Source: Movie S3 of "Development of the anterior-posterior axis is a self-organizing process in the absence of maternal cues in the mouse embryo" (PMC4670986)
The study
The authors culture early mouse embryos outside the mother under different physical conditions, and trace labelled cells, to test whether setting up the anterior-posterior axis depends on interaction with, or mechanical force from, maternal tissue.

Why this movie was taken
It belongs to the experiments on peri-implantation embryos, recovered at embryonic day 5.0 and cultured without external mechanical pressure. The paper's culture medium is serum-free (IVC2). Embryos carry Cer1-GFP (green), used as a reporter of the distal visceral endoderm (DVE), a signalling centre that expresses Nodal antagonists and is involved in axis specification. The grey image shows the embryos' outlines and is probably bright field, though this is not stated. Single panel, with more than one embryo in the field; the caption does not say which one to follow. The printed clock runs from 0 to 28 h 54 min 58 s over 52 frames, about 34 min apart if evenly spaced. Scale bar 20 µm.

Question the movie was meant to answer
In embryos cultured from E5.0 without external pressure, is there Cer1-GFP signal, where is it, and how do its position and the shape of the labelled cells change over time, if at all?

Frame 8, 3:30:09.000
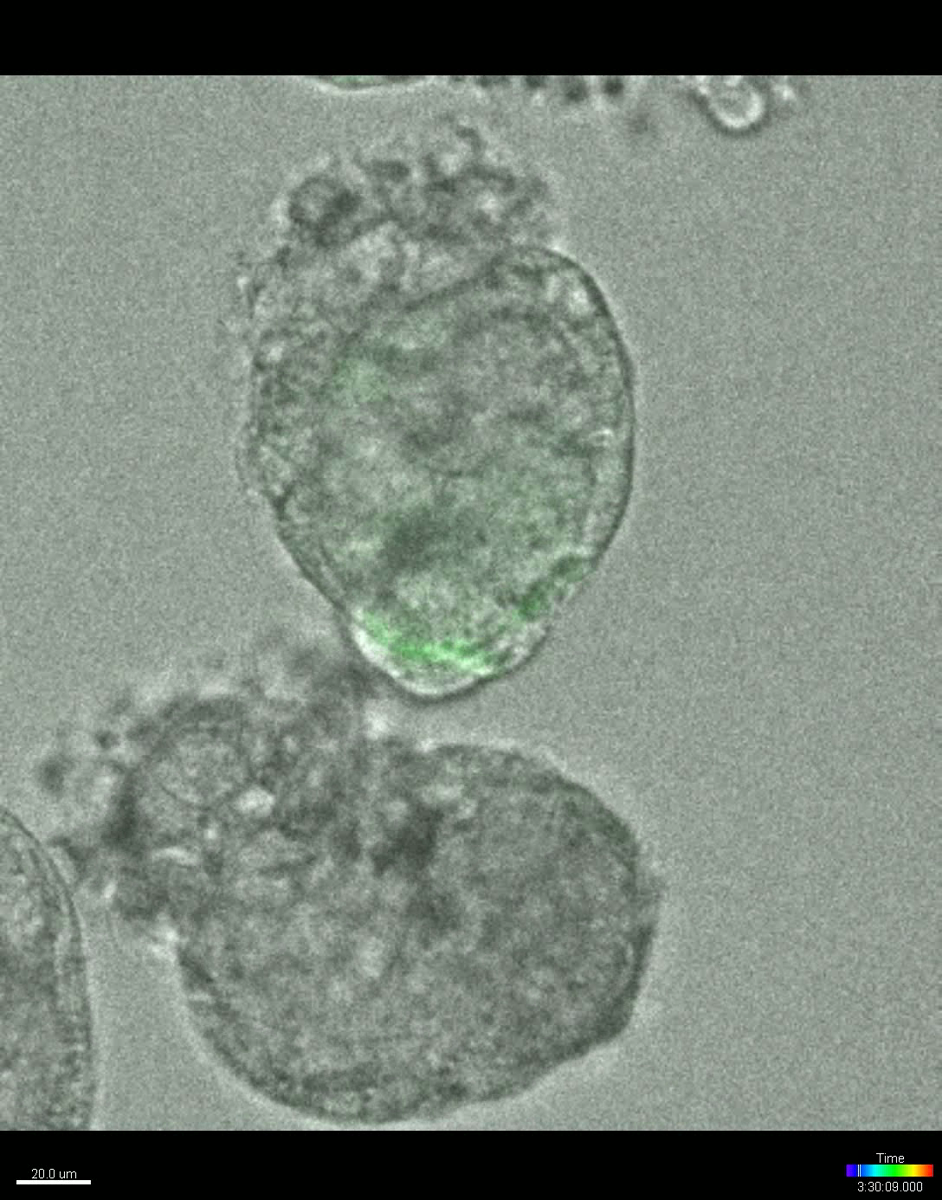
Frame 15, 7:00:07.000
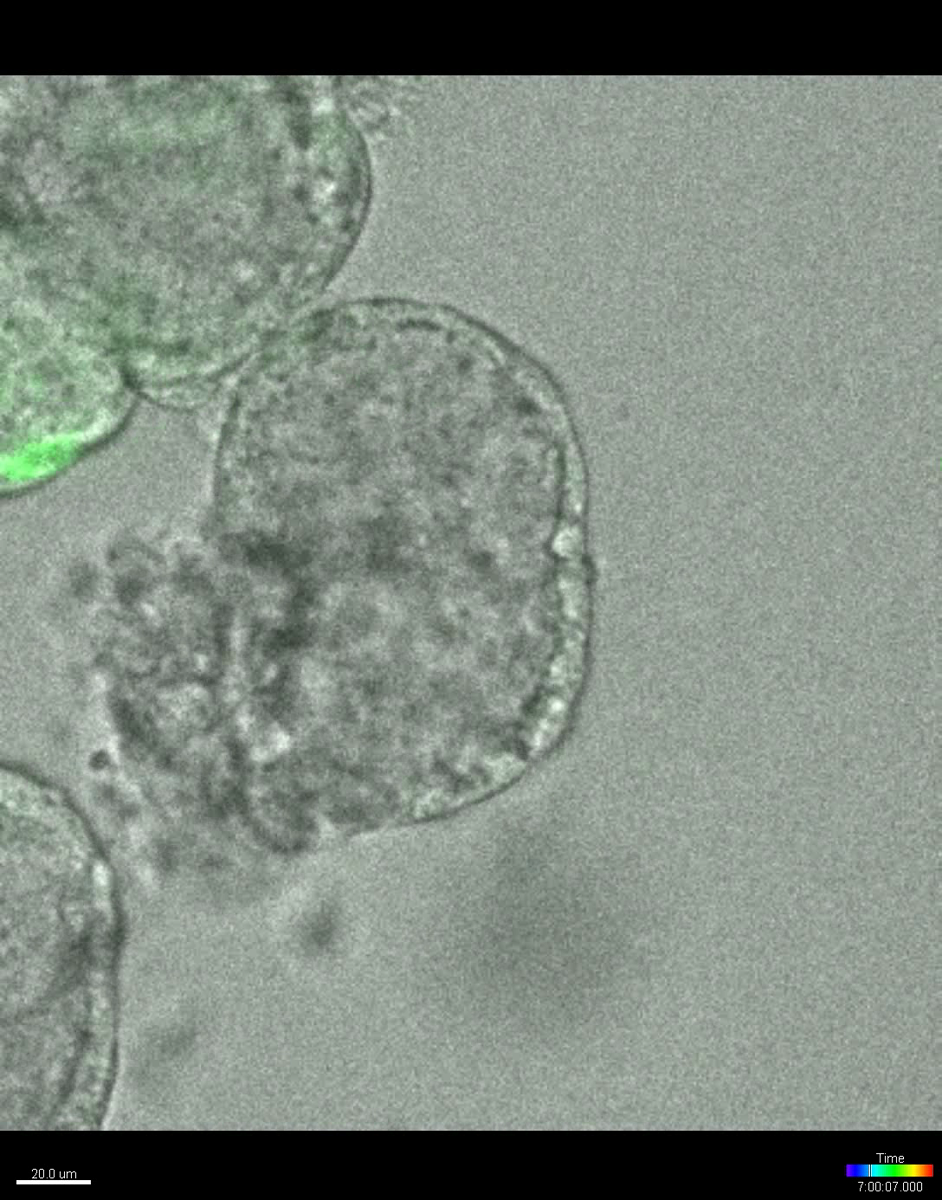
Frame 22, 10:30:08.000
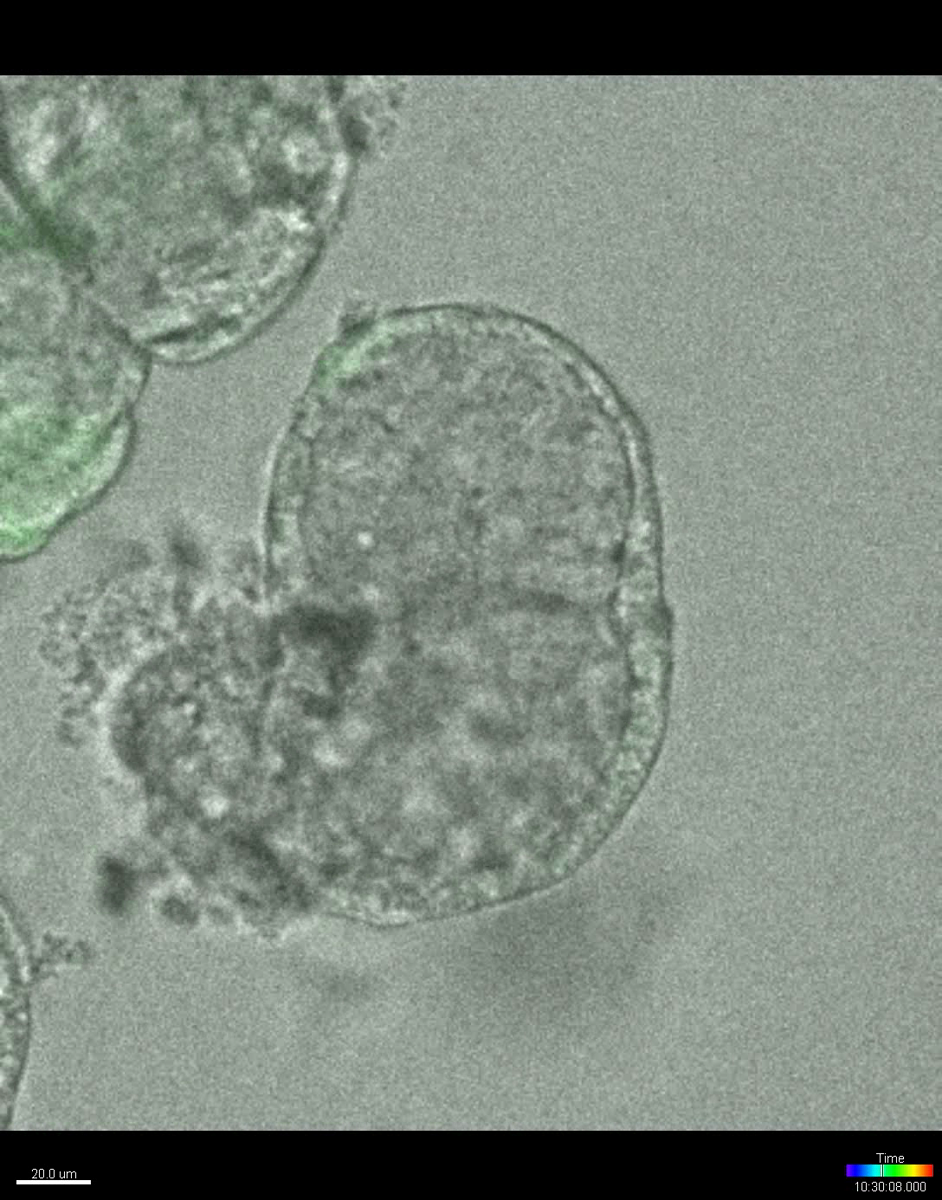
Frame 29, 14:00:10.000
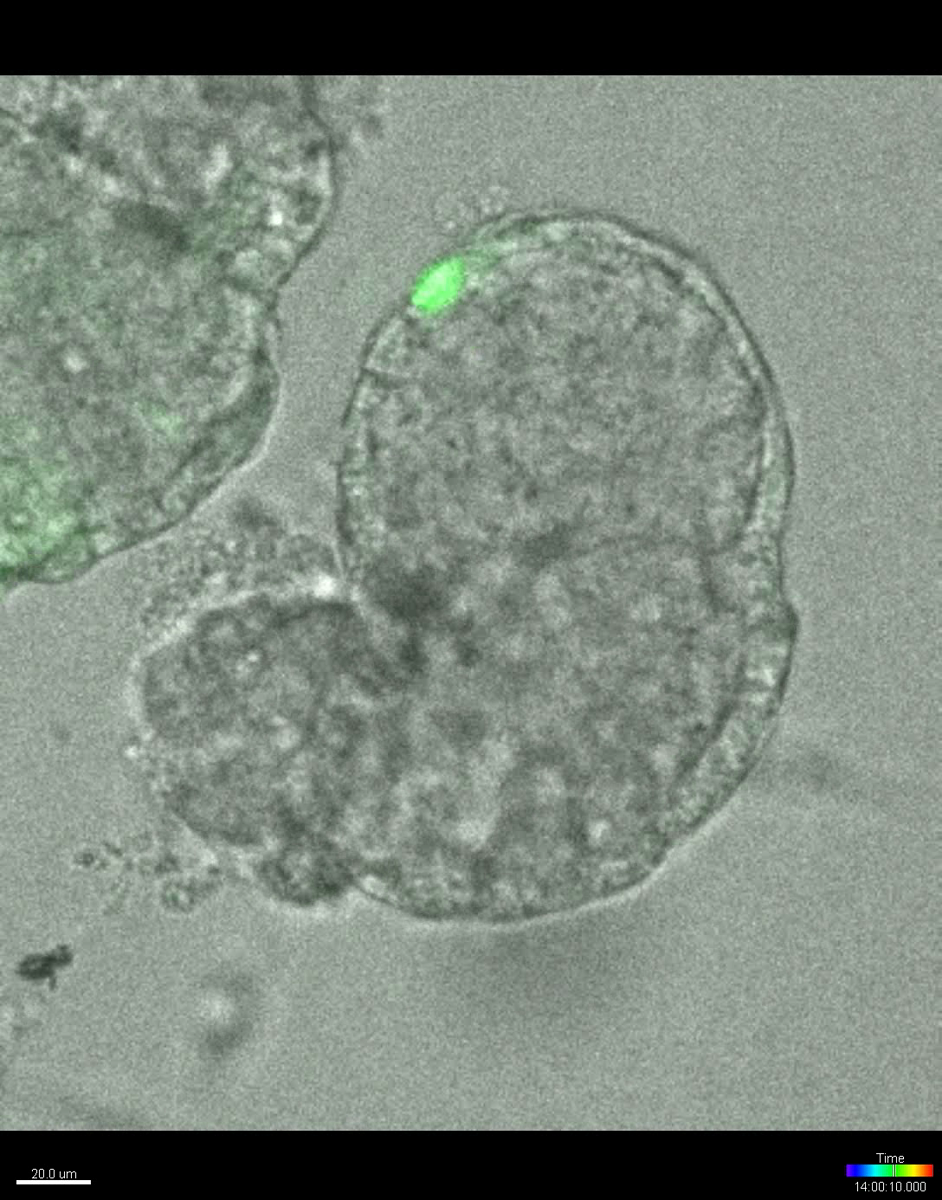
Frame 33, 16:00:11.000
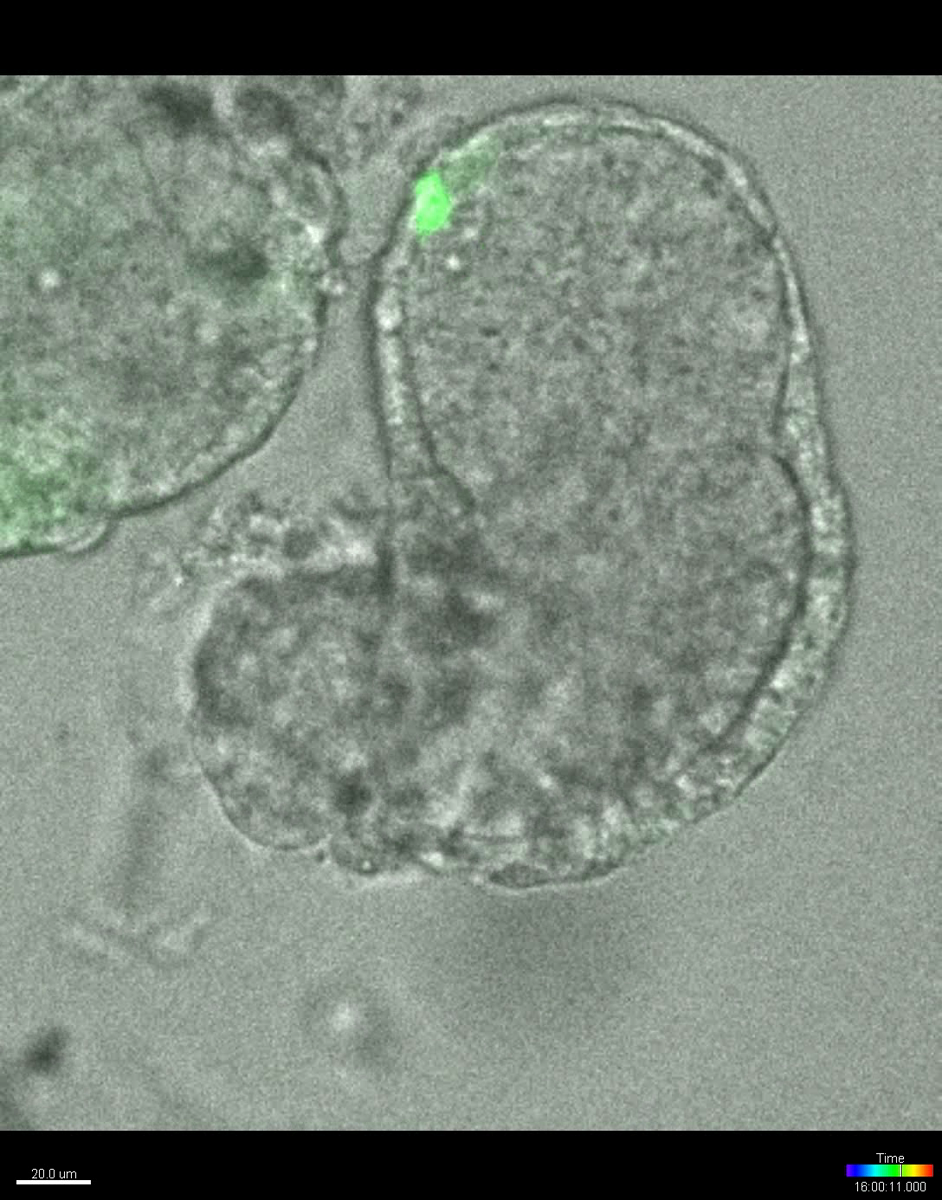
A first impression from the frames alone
Cer1-GFP rises in the VE stretch that earlier touched a neighbouring embryo. Seen: the upper embryo presses against or lies very close to this shoulder at about 5.5-8 h, then moves away. From 10 h the reporter appears in the VE of about the same shoulder and becomes bright by 11.5-12 h, off-centre from the start. Inference: the culture has no imposed pressure, but the embryo may not be free of contact. Touch, or Nodal/BMP antagonists and ligands from a Cer1-positive neighbour, could bias where or when Cer1 switches on. Coincidence is also plausible, because the embryo turns and the shoulder is close to where the DVE normally forms. The notes treated the neighbour mainly as a source of stray light.

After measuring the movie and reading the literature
Faint Cer1 patch came before the local touch
In one filmed mouse embryo a marker of the future front end brightens where a neighbouring embryo had brushed past, but a faint patch was already there while the neighbour was closest to a spot over 30 micrometres away, so local touch is unlikely to have chosen the place.

Missing tests first: the same cells could not be followed in 3D, raw fluorescence is unavailable, and no isolated E5.0 embryo was filmed for onset time. Everything below about timing concerns one embryo in one optical view.

The first reader asked whether Cer1, a marker of the cells that set the mouse embryo's anterior side, switches on in the visceral endoderm because a neighbour touched it there. The proximity is real: at 6.5-8.5 h the neighbour lies 0.5-5 µm away in the image plane, and in 5 of 5 frames the nearest point is within 4 µm of the patch; at 9 h the gap is 16 µm. Peak reporter signal then rises about ninefold by 11.5 h.

The proposed order of events fails. Along the unwrapped rim of the embryo, the brightest point sits in the same stretch in 16 of 16 frames from 4 to 11.5 h. In all five frames at 4-6 h the patch exceeds every other rim window. In the first three the neighbour's nearest point is 33-39 µm away along the rim. Glare should be strongest on the rim directly beneath the bright neighbour, but that rim is dimmer than the patch in 5 of 5 frames.

Several measurements count against a stronger statement. At 4 h the neighbour was already 1.6 µm from the embryo at another site, so the patch precedes local touch but not all proximity, and a diffusible cue is not excluded. Frames at 2-3.5 h are inconclusive, with only 2 of 4 peaking at the patch. At 7.5, 8 and 9 h patch and background rim are barely separable, and at 6.5-7 h glare intrudes. Rotation and a loose landmark mean that early and late cells may differ.

Other evidence makes contact unnecessary, at least for presence and asymmetry. Two of two other Cer1 movies show onset with the embryo alone in view, though from younger blastocysts. In the paper, E5.0 embryos cultured individually were Cer1-positive in 86% and asymmetric in 74.5% (n=59), with similar results in hanging drops. Fig. S2K shows this same embryo with its neighbour at 7:30 and the patch from 12:00, without discussing contact. Intrinsic selection of future DVE cells and early tilted Cer1/Lefty1 domains are published.

I conclude that the coincidence is seen, its cause is untested, and local touch as the trigger is not supported. What remains is small: in this one embryo, signal is probably detectable by about 4-6 h, earlier than the 10 h first read from the stills.

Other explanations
1. Local touch or neighbour signals choose the site (about 5%). For: overlap at 6.5-8.5 h; neighbour already near-touching elsewhere at 4 h, so a diffusible cue is not excluded. Against: the rim nearest the neighbour at 4-5 h is not the labelled part; single-embryo culture also gives asymmetric Cer1.
2. Contact boosts an existing patch (about 6%). For: brightening follows separation. Against: peak signal falls during near-contact (9.2 at frame 15, glare included, to 4.9 at frame 18); n=1, no matched untouched embryo.
3. Early patch is glare, refraction or autofluorescence and onset really is about 10 h (about 7%). For: weak signal, bright neighbour nearby. Against: glare control. If true, the 10 h timing returns but still proves no causation.
4. Early and late signals are different cells in the same stretch (about 7%). For: rotation, dip at frames 16-19, loose landmark. Against: rim maximum stays in one stretch in 16 of 16 frames. Not excluded in 2D.

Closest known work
Nearest: PMC4670986 (opened, source). Same: Cer1-GFP domain forming off-centre in E5.0 embryos, including singly cultured ones and this very embryo. Different: no analysis of neighbour contact or of faint signal before 12 h. Left as new: only that this one embryo's patch is faintly detectable at about 4-6 h.
PMC5686177 (opened, passages): future DVE cells selected by Nodal signalling and chance, via Lefty1 at E3.5-4.5; intrinsic basis, earlier stage, other reporter.
PMC4216468 (opened, passages; review): Lefty1 and Cer1 domains already tilted before migration; also summarises Hiramatsu et al. 2013, where narrow cavities induced Cer1. That original was not opened.
PMC11176336 (opened, passages): restricted AVE differentiation in embryo-like aggregates and VE cultures; no contact between embryos tested.
Searches returned no paper on embryo-to-embryo contact setting Cer1 position; limited to open PMC.

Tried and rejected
Green channel view (dominated by the grey image). First patch search used a preset window; repeated over the whole rim to remove that bias. Glare as sole source at frames 9-13: rejected by the rim-beneath-neighbour control; unresolved at 14-15. Onset pushed back to 2 h: not accepted, 2 of 4 frames only. Bleb as exact landmark: too variable.

